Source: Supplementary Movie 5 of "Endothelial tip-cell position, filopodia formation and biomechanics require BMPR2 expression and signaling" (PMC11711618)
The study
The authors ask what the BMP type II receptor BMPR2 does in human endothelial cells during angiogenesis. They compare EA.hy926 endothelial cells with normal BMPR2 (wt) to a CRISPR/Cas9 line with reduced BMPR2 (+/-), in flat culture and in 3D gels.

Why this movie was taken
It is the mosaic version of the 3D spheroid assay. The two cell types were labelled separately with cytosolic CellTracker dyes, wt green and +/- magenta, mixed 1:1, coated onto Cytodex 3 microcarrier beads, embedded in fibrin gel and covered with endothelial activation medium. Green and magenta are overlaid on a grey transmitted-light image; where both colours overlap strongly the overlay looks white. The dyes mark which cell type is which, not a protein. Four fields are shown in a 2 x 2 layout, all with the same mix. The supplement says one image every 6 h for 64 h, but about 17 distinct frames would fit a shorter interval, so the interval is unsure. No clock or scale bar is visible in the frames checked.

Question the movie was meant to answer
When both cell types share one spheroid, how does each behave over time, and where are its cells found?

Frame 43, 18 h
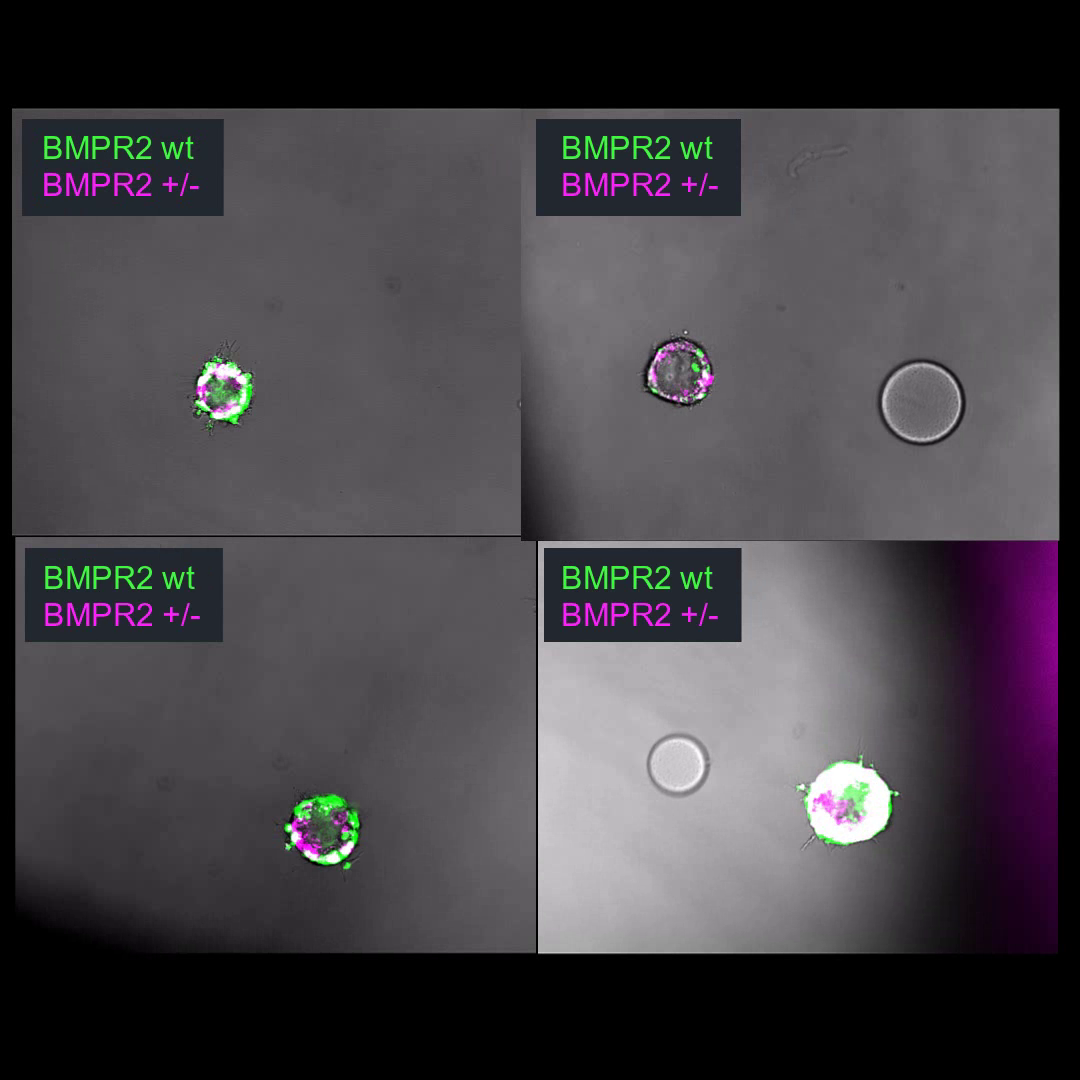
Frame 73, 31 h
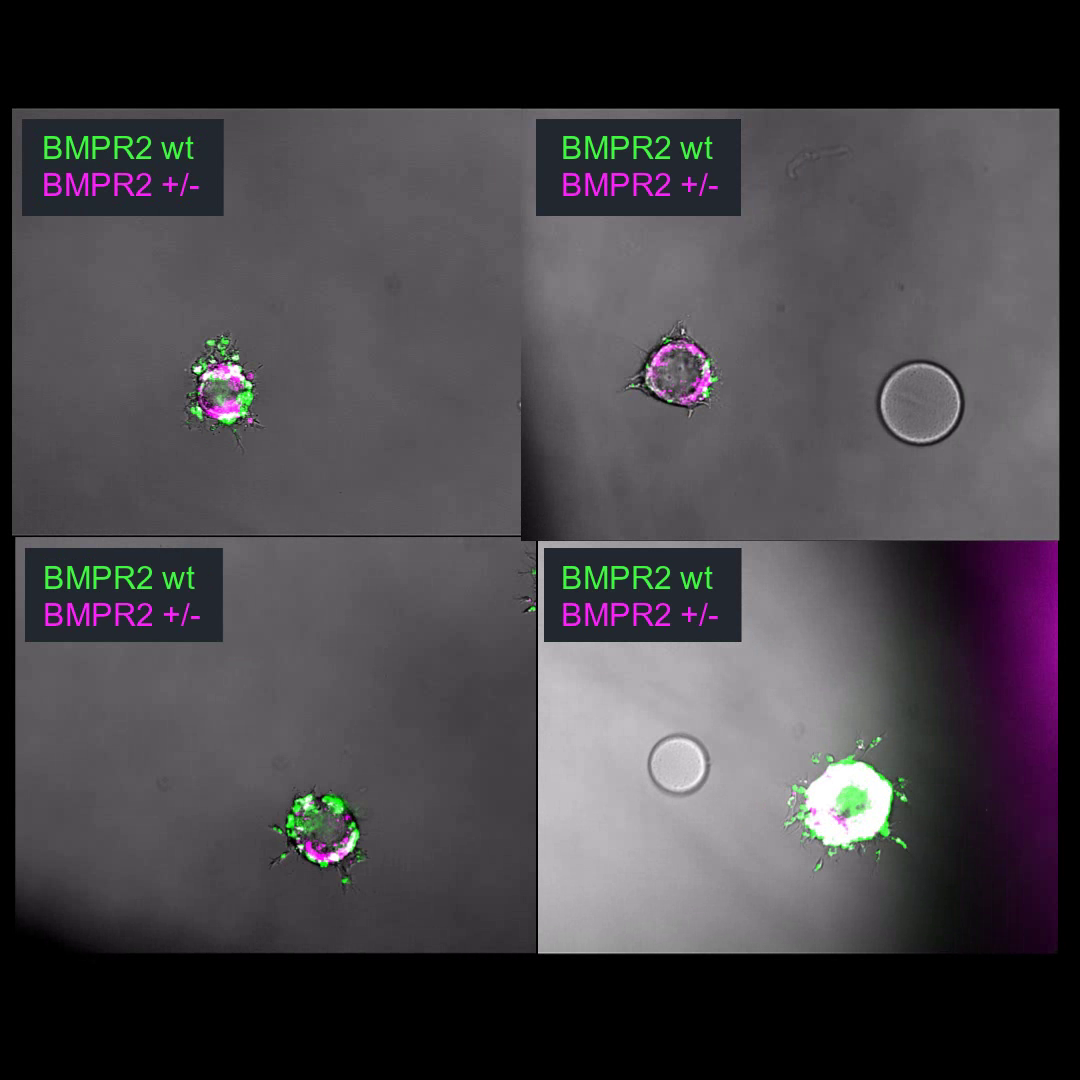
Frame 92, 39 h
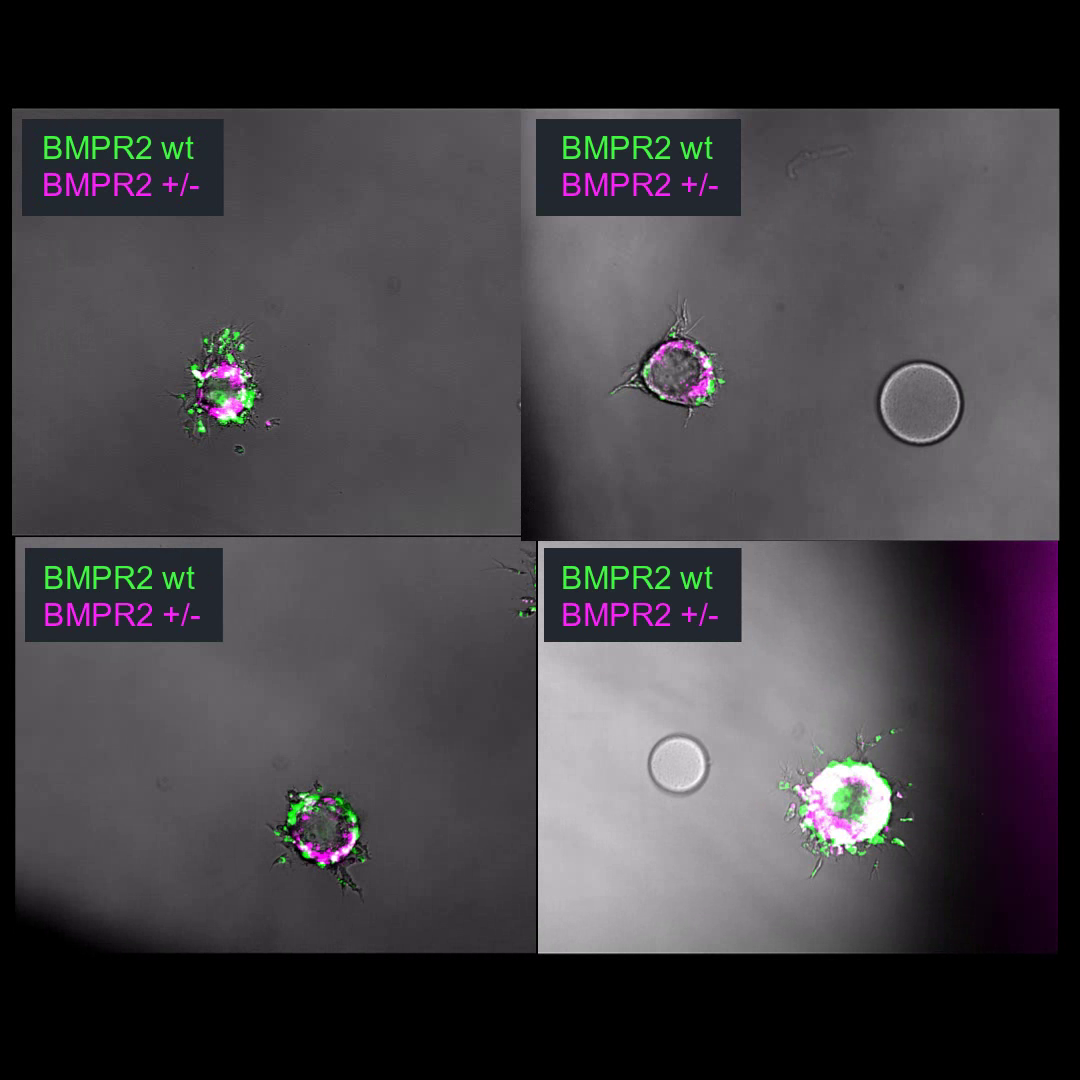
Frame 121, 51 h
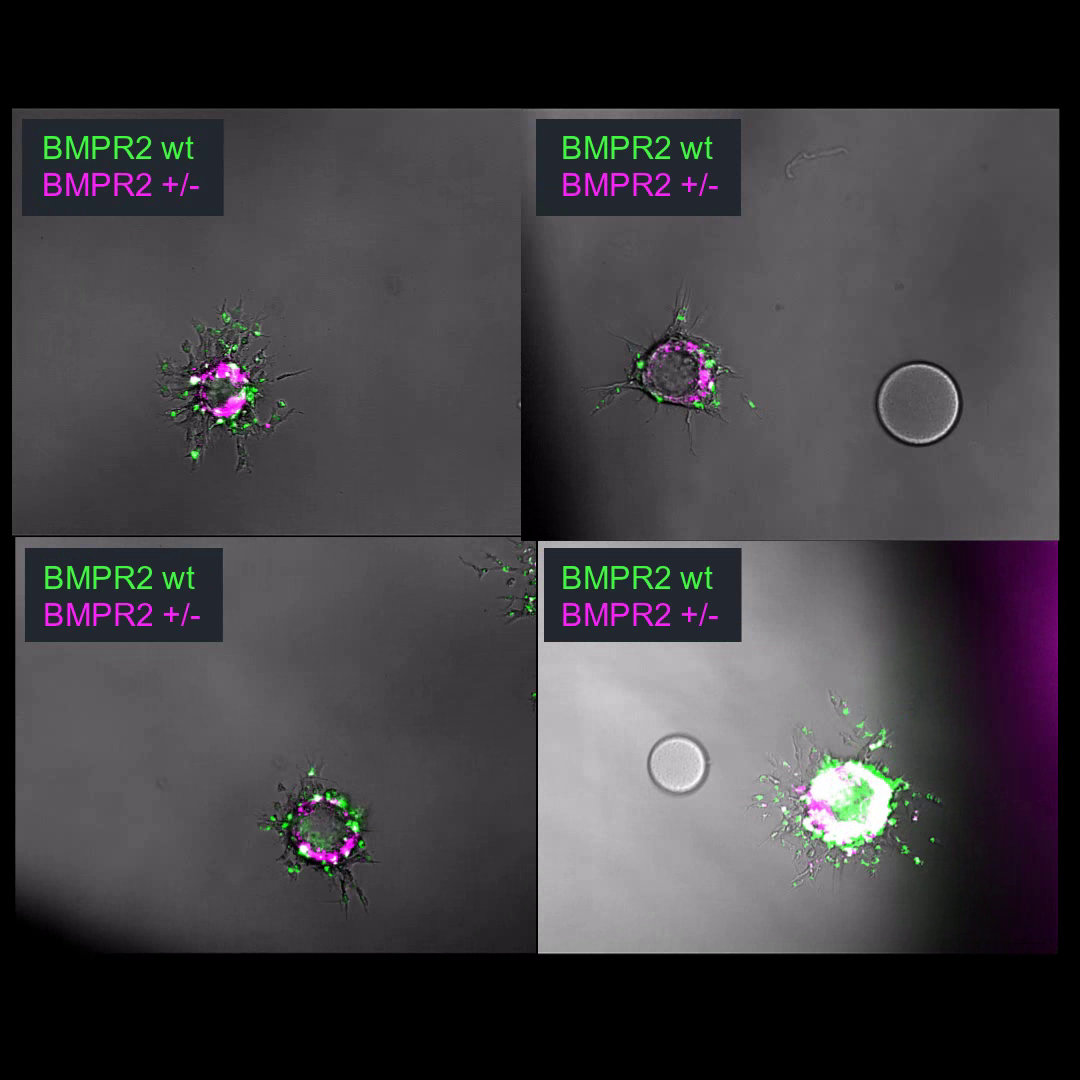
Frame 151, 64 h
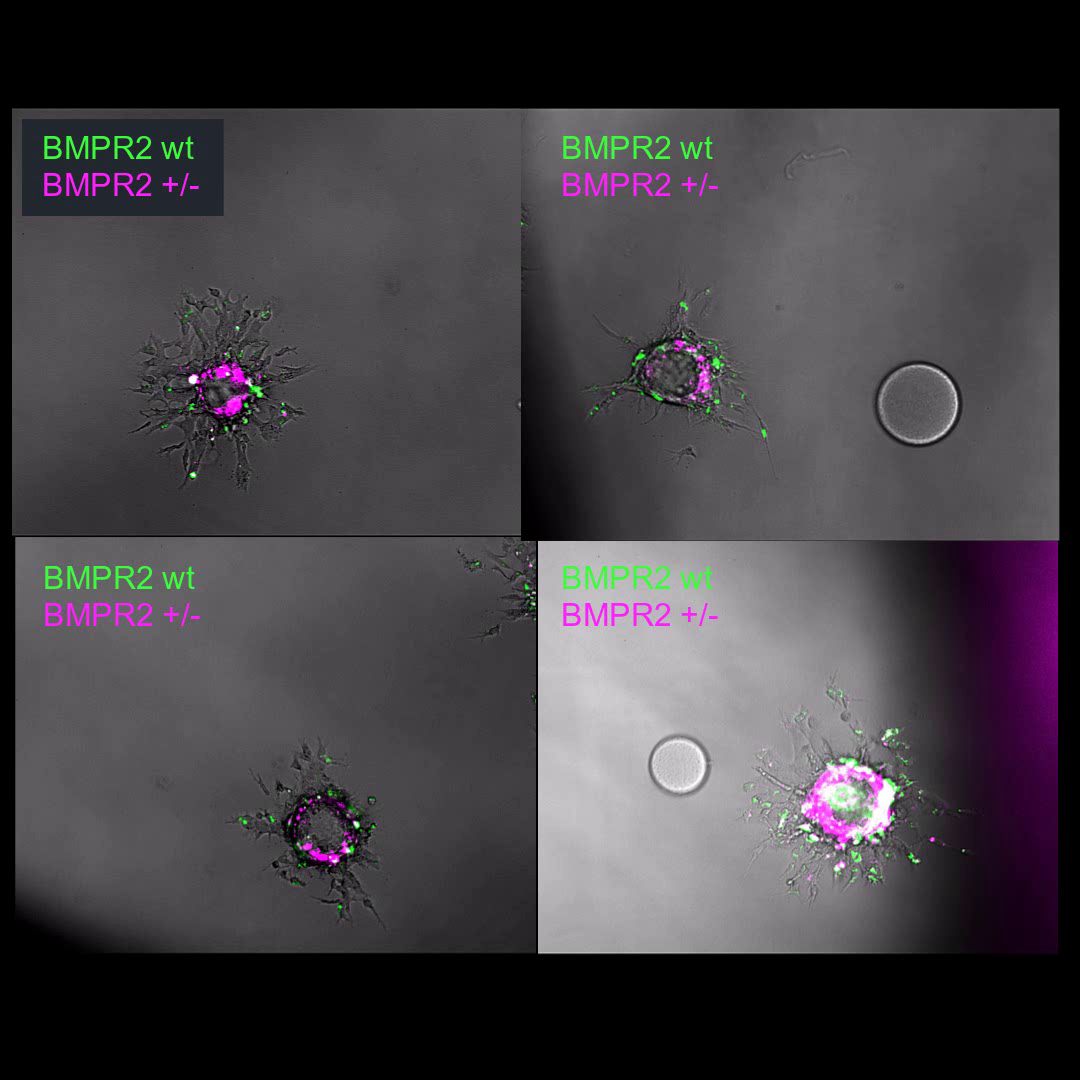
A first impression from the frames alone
In a shared spheroid, wt cells supply most readable invaders while most readable BMPR2 +/- cells stay on the bead. Seen: from 18 h most dyed bodies in the fibrin are wt, and by 51 to 64 h the readable +/- signal lies mainly on the bead surfaces, with a few +/- spots outside. Both genotypes share the same gel and medium, so a general medium or matrix difference cannot easily explain the bias. Inference: full BMPR2 dose may favour leaving the parent layer, or reduced dose may favour adhesion to the bead. Competition, unequal dye brightness and faded dye in invaders remain possible.

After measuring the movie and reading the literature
Normal cells lead sprouts in mixed bead cultures
When blood-vessel lining cells with normal or reduced BMPR2 share a bead, most spots of readable dye outside it (100 of 136 at the end, on four beads) belong to normal cells, which is the main result the authors already report, although most material in the gel carries no readable dye by then.

In this mosaic bead assay, endothelial cells with normal BMPR2 (green) and reduced BMPR2 (magenta) start mixed on one bead and invade fibrin. The first reader saw that readable invaders are mostly wt while readable +/- cells stay on the bead. The pixels confirm this for readable dye. In the last image 100 of 136 off-bead blobs are green, in the same direction on 4 of 4 beads, while the bead zone is 74-93% magenta by coloured area. The bias survives two colour thresholds and four choices of bead edge. Green is outermost in 33 of 38 readable sectors, or 30 of 35 by a second method.

The causal reading lacks a wt/wt two-dye mix, nuclear reporters and rescue in the mosaic, none of which can be run here. Most invading material is also unreadable: 71-90% of sprout texture lies away from dye, and sprouts pass the outermost dye in 42 of 48 sectors. The authors likewise counted only cells with detectable colour.

Several measurements limit the claim. The bias at 18 h rests on three blobs and is solid only from about 30 h. The magenta share off the bead then rises from 2 of 32 blobs to 36 of 136, and the lower-right bead is near parity far from the bead at one late image, 15 to 11. Two beads start green-rich and supply 69 of 100 green blobs. The upper-right bead starts mostly magenta and still ends 22 to 0, so seeding alone does not explain the bias. The file holds 11 distinct images, not about 17, which fits 6 h spacing.

The flat mixed gap agrees in part: wt colour moves ahead at both edges, but it was slightly ahead at the start and barely leads by columns at one edge. Wt cells close a flat gap faster, and wt-only beads sprout further. An advantage of the wt line in leading is therefore the best explanation. BMPR2 dose as its cause, adhesion to the bead, and exclusion by neighbours are untested by this movie.

The finding is the source paper's own central result. Fig. 3d-f counts tip cells by colour at three times, the movie legend says wt outcompetes +/-, and Supplementary Fig. 22 provides the dye swap the reader asked for. Fig. 3e also shows +/- stalk cells off the bead, against full retention. What remains is a caution about unreadable invaders, not new biology.

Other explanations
1. Dye artefact. FOR: dye is lost or diluted in most sprout texture; a protocol warns of long-run CellTracker toxicity. AGAINST: published reversed labelling gives the same positions, though shown as representative images without counts. About 5% as main cause.
2. Many dye-poor invaders are +/-, so the bias is overstated. FOR: 71-90% of texture is dye-poor. AGAINST: +/- cells would have to lose either dye selectively, since the swap agrees. About 10% that it reverses the conclusion; some overstatement cannot be judged.
3. Unequal seeding. FOR: UL and LR start with much more readable green and supply 69 of 100 green blobs. AGAINST: UR starts magenta-rich and ends 22/0; LL starts even and ends 9/1. About 5% as main cause; a contribution in two beads is plausible.
4. Stronger +/- adhesion to bead or neighbours. FOR: broader beta-catenin junctions. AGAINST: bead adhesion not tested. Compatible with the main reading and not separable from it here.
5. Clone difference unrelated to BMPR2. Not excluded by the movie; about 10%, and it would look identical to the line advantage seen here.

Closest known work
PMC11711618 (source, opened) is the nearest: same assay, same result, counted, with dye swap. What is left as new is only the measured dye-poor share and the late rise in off-bead +/- dye, both about how to read the movie.
PMC5636702 (opened by keyword): HUVEC spheroids; ALK3 knockdown lowers and ALK2 knockdown raises nuclei in tip position. Same pathway; no mixed-genotype bead in the passages read.
PMC7567607 (opened, abstract passage only): in mosaic zebrafish vessels wt cells leave the dorsal aorta while Apelin-signalling-defective ones remain. Same pattern, other pathway.
PMC4528263 (opened, abstract passage only): NRP1 drives CDC42-dependent tip filopodia; parallel mechanism, other gene.
PMC8445886 (opened by keyword): the 1:1 CellTracker bead protocol; same method, no BMPR2.

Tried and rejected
First colour script returned nothing; replaced by a check. Threshold effect rejected: 25 and 50 agree. Bead-edge effect rejected: gaps of 6-24 px agree. Colour fringe as origin of all off-bead magenta rejected: 23 of 36 isolated from green. Recovering a faint genotype colour in dye-poor sprouts failed. Fading over time not used because saturation and display scaling change. Movie 2 column leadership was weak at the bottom edge, so it is partial support.

